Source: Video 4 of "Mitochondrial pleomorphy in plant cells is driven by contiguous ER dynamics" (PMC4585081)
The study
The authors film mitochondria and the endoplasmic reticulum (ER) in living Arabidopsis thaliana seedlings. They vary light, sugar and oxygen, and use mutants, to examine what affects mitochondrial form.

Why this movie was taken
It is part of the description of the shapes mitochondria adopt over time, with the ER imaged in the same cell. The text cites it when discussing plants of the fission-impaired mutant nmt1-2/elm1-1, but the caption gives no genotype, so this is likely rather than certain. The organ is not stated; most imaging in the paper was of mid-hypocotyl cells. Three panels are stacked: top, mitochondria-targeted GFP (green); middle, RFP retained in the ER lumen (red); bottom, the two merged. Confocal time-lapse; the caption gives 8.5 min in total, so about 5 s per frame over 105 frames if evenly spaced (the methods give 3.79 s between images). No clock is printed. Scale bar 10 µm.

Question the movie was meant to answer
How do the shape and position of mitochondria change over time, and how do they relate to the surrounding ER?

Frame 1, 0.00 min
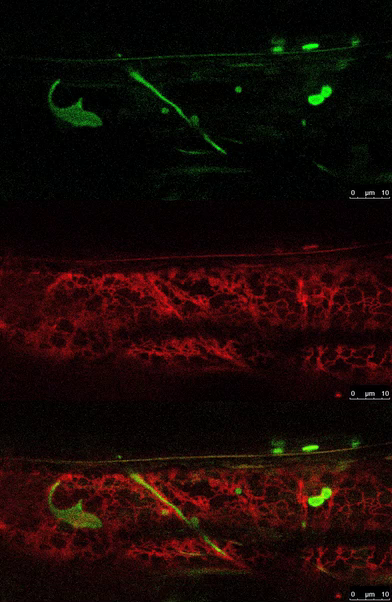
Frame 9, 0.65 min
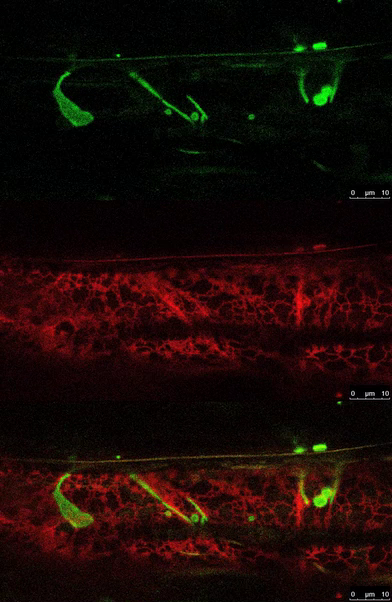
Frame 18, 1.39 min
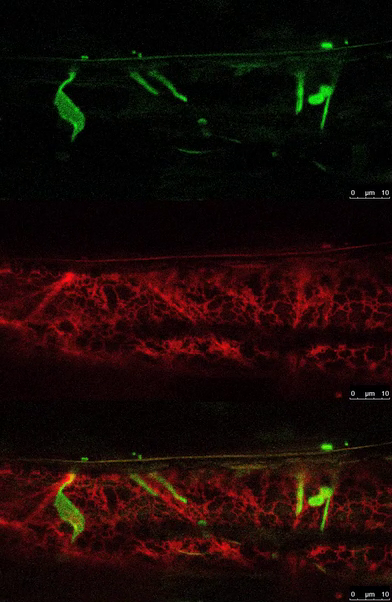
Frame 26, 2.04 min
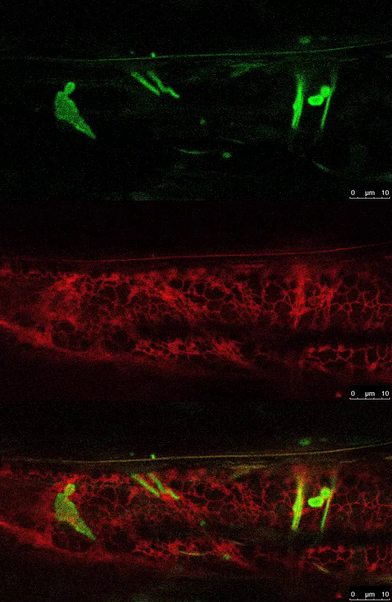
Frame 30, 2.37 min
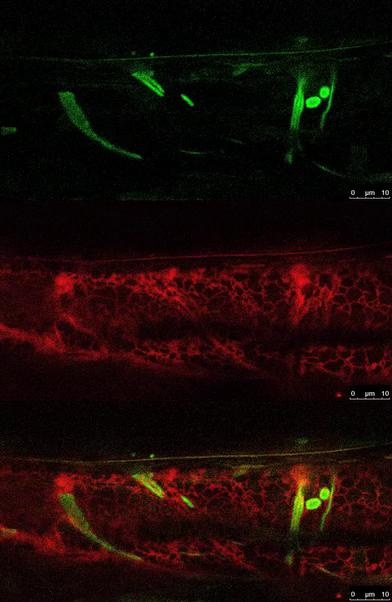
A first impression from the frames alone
A nearly stationary round mitochondrion marks in advance where the long rod folds into a hairpin. Seen: a small round mitochondrion touches or overlaps the rod from 0.00 min and barely moves. When the far arm doubles back (0.41-0.90 min), the bend forms at this body and curls around it. The body stays there after the arms have slid away (about 1.14-1.39 min). Inference: the body or its anchor may act as a post or pulley, or it may sit on an actin junction where the moving arm switches track. Either would mean that contacts between organelles help set where a giant mitochondrion bends. The notes mention the small body but not that it predates and marks the fold. A chance overlap in one focal plane remains possible.

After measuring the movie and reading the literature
A long mitochondrion's fold stops at a small one
Once, in one filmed plant cell, a long mitochondrion folded near its far end, the fold ran back until it reached a small round mitochondrion that was already there, and the long one then slid past with its bend held at that spot.

This is one event in one cell, filmed in one plane without actin or depth, so the cause is untested.

The movie shows giant mitochondria in a plant cell, with the ER in the second channel. The first reader noticed that a small round mitochondrion lies where a long rod later makes a hairpin. That is true, but the order of events differs.

From frame 1 the round body lies against the rod and hardly moves for 15 frames, while the wall and a static line do not drift. At frame 6 the rod kinks about 9 µm further out, near its far tip. By frame 7 the kink is half way back, by frame 8 beside the body, and by frame 10 the rod curls round it. The body does not start the fold; the fold stops there. In frames 9-15 the sharpest point is 1.85-2.29 µm from the body's centre, against 3.3-5.6 µm for the median rod point. Still, 12-26% of rod points lie nearer, and rod and body partly overlap in projection.

The rod then breaks on its near arm. The remaining hairpin keeps nearly the same length (19.2, 18.2, 18.1 µm) while its tail side shortens from 8.3 to 2.4 µm and its leading side grows from 10.9 to 15.7 µm, with the bend fixed. It moves like a rope drawn round a post. The body also seems to shift about 1 µm towards the arms, but focus and the nearby rod can mimic this.

A second rod in the same movie rests against a faint, ER-ringed disc already there (frames 88-105). Yet of eight bends noted by eye in Movies 4 and 2, one sat at a round mitochondrion, two at other rounded organelles and five at none. No other movie of five opened shows a matching event. A body is not needed for bending.

The best account is a snag on the body or on what anchors it. The main rival is an actin or ER junction at the same place: a bright ER strand runs along the rod to this spot, and in Movie 2 such a junction holds a bend alone.

The source paper uses this movie for beads-on-a-string forms and assigns contortions to the ER. Seven searches found work on organelles affecting each other's movement, none describing this (one paper's passages read). Fast z-stacks with actin and outer-membrane markers, and more hairpins, would decide.

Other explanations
1. Actin or ER junction at the spot, with the body only parked there (about 35%). For: a bright ER bundle runs along the rod and ends by the body; a second round mitochondrion seems to follow the same diagonal (beside the body in frames 11-16, round body at (211,140) in frame 19; by eye, tracker lost it); Movie 2 has a bend held on an ER junction with no body. Against: the curve follows the body's outline in frames 10-15. Not separable here from a body anchored at such a junction. 
2. Edge of the in-focus cortical layer (about 12%). For: body within about 1 µm of the ER edge, y 118-122. Against: the edge spans the field and does not explain this x position; the first kink was across the band. 
3. Chance overlap at different depths (about 8%). For: one plane; overlap in projection; rod dim beside the body in frames 1-8; a bend landing within 2.3 µm of one point on a 33 µm rod has about 14% odds (inference). Against: body and loop both sharp in frames 10-15; bend held while the rod slides. 
4. The body is a bead of the same rod: unlikely, it stays separate after the rod leaves. 
5. Drift or movie artefact: not supported.

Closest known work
PMC4585081 (source, opened): nearest. Same movie; loops and bends put down to ER contact. Left as new: one fold that starts elsewhere, stops at a pre-existing round mitochondrion, and a rod that slides through the held bend. 
PMC13680970 (opened at keyword passages): do plant organelles affect each other's motion indirectly; motors and anchors added, effects on speed; passages read describe no bending of one mitochondrion round another. 
PMC7935954 (abstract opening only): Arabidopsis mitochondrial movement during association with chloroplasts; movement, not folding, in the part seen. 
PMC13131547 (abstract opening only): modelled collisions and jams of axonal mitochondria; different system, no post-and-rope event in the part seen. 
Seven title/abstract searches were made, so absence is weak evidence.

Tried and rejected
Drift and splicing: not the cause. Reading that the fold starts at the body: rejected. Left-hand dot: tracker lost after frame 10, passage by eye only. First disc fit for the second rod was biased by the bright rod and put the rod at 0.5-1.0 µm from its centre; repeated with the rod masked, which may bias the opposite way by a pixel or two. Body upper edge failed at frames 10 and 16. Fragment lengths after frame 15 (14.2, 12.1, 9.8 µm) fall and are not used, since the upper end may leave the plane. No matching hairpin in sampled frames of the other movies.

